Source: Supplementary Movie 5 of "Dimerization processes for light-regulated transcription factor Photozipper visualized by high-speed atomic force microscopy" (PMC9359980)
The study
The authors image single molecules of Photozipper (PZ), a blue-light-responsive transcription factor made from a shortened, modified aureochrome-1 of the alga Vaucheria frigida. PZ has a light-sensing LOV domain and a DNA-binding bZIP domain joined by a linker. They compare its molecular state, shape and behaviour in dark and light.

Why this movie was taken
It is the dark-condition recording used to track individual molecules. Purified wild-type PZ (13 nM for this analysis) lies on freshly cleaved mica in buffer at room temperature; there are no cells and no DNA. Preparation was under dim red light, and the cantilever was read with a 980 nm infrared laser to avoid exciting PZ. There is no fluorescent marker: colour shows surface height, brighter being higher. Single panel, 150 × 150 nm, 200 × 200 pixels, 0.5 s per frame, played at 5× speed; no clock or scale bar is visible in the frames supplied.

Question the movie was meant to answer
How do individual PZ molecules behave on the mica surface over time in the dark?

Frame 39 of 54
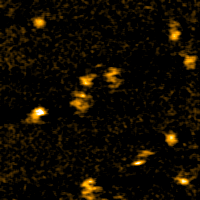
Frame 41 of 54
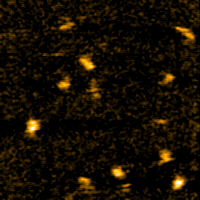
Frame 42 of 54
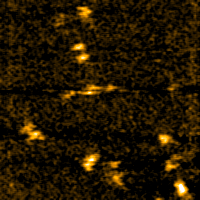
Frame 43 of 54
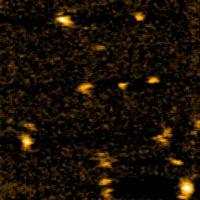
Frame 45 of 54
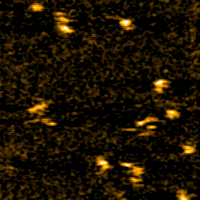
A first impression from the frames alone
The same two dark-state molecules may stay in a loose, reversible partnership for about 7 s. Frames show a tall particle (40-41), touching lobes (42), a tall and a low body about 12 nm apart (43), then two bodies about 24, 12, 22, 25, 26 and 20 nm apart (44-49), one tall particle again (50), touching lobes (52) and two bodies about 29 nm apart (54). In the sampled frames the gap never exceeds about 30 nm. If each low molecule moved independently by about 12 nm per scan, the separation would be expected to reach roughly 50 nm or more over this interval. Inference: a weak attraction, a shared patch of mica, or a flexible tether between disordered segments may hold the partners near each other between contacts. That would be a third state between free monomer and dimer, which a simple monomer/dimer description omits. Nearest-neighbour matching and exchange with newcomers could produce the same impression.

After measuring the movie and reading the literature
Two protein molecules part and meet again
In one dark recording, one pair of Photozipper bodies on mica separated, stayed within about 32 nm for several seconds and merged again once; known reversible pairing plus random walking can produce this, but a loose partnership cannot be ruled out from a single pair.

What could not be settled comes first. The decisive tests, faster imaging to keep identities, raw heights, a zipper mutant and higher salt, cannot be run on this file. The case is 1 pair in 1 movie with 1 clear reunion, and 0 of 1 comparable dark recording repeats it.

The event is real. A compact body (frames 39-42) opens into two bodies 11.6, 25.5, 15.0, 20.7, 25.8, 25.5 and 21.8 nm apart (43-49), is one tall body in frame 50, is in close contact in 51-52, and opens to 15.3 and 32.0 nm. In frame 49 both bodies share scan lines, so this is not one molecule seen twice. No other visible body is within 40 nm of the pair centre, but the left border is close, and which molecule is which is lost at every contact.

Does something hold them together? Photozipper already has a minority of dark dimers with a mean lifetime of 8.1 s, so the compact frames need no new state. The first reader is right that two purely free walkers would usually drift farther: only 6-9% stay within 32 nm for 12-14 frames. But the interval is partly bound. When I added reversible dimers to simulated fields, a pair staying this close and reuniting after six or more open frames appeared in 54 of 320 movies. Its relative motion also matches independent steps (15.8 against 16.3 nm) without a clear plateau. Across the field there is no excess of close neighbours; injected pairs show that this test would reveal widespread pairing but not a single pair.

Several results go the other way. If the visible isolation is required too, only 2 of 320 simulated movies match, and 0-5% without binding; this condition was added after seeing the pair. Reunion per opening was 0.5-5.2% in the full simulation, lower than the 8-12% of the simple calculation. The gap is slightly raised above its flanks in 4 of 7 open frames, clearly in two, though absent in three. The pair's steps are smaller than those of other low bodies (11.4 against 14.7 nm). The paper's own estimate for a fully unfolded bZIP-linker is 24.1 nm, so a tether is physically possible, although the measured dark length is 6.2 nm.

I judge ordinary pairing plus chance re-encounter most likely (about 70%) and a loose partnership possible (about 10%). The paper covers the monomer-dimer exchange but, in what I read, does not follow a dark pair that rejoins. What is left as new is one distance record, not a mechanism.

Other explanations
1) Weak attraction or flexible tether (about 10%). For: free walkers with no binding stay within 32 nm for 12-14 frames in only 6-9% of trials at 11 nm steps, and shuffled directions of the observed steps give P = 0.07; visible isolation makes chance rarer (2 of 320); gap height exceeds flanking background in 4 of 7 open frames, clearly in f46 and f54 (0.078 against 0.035), but not in f47, 49, 53; the paper estimates 24.1 nm for a fully unfolded bZIP-linker, so two could span 32 nm; buffer had only 1 mM NaCl. Against: the paper measures 6.2 nm for the dark bZIP-linker; no neighbour excess at 10-30 nm (ratio 0.77 overall). Control: injecting 1, 2 or 3 close pairs per frame raises that ratio to 0.91, 1.07, 1.23, so widespread pairing would show, but one pair would not be distinguishable. 2) Exchange with newcomers or a hidden third molecule (about 12%): left border near, tall body in f47, identities lost at contacts; against, no visible third body within 40 nm. 3) Shared mica patch or tip effect (about 8%): not tested directly; the pair centre moves with about 8 nm rms steps. Split image of one molecule: disfavoured by f49.

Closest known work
PMC9359980 (opened; nearest, and the source): same protein and movie, dark monomer-dimer equilibrium and lifetime; left as new is only the distance record of one dark pair opening and rejoining. PMC8184817 (opened, passages): PZ mutants in bulk, dark PZ described as monomer, monomer-dimer equilibrium; no single pairs. PMC5913388 (opened, passages): transient D2 receptor dimers by single-molecule tracking; it subtracts incidental meetings measured with a monomer reference, and argues that long co-tracking implies interaction, which speaks for rival 1; different protein, and membrane instead of mica. PMC4981600 (abstract opening only): membrane inhomogeneity and receptor dimerization. Two searches on rebinding in two dimensions gave nothing on this protein.

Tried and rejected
Simulation with reflecting walls and median isolation gave 19-33% of movies; stricter versions gave 0-5% and 2 of 320 with binding, so the first number is not used. Step spread by brightness: 14.7 nm rms for low and 8.2 nm for tall isolated bodies; the pair's 11.4 nm is below the low-body value, and the paper's mean D of 130 nm2/s corresponds to about 16 nm; a slower pair stays close more easily, so this could be choice of case or a real restraint. Volume on merging: unusable because of saturation and varying contrast. Exactly repeated consecutive frames: none. Not possible here: raw heights, faster imaging, a zipper mutant, higher salt.

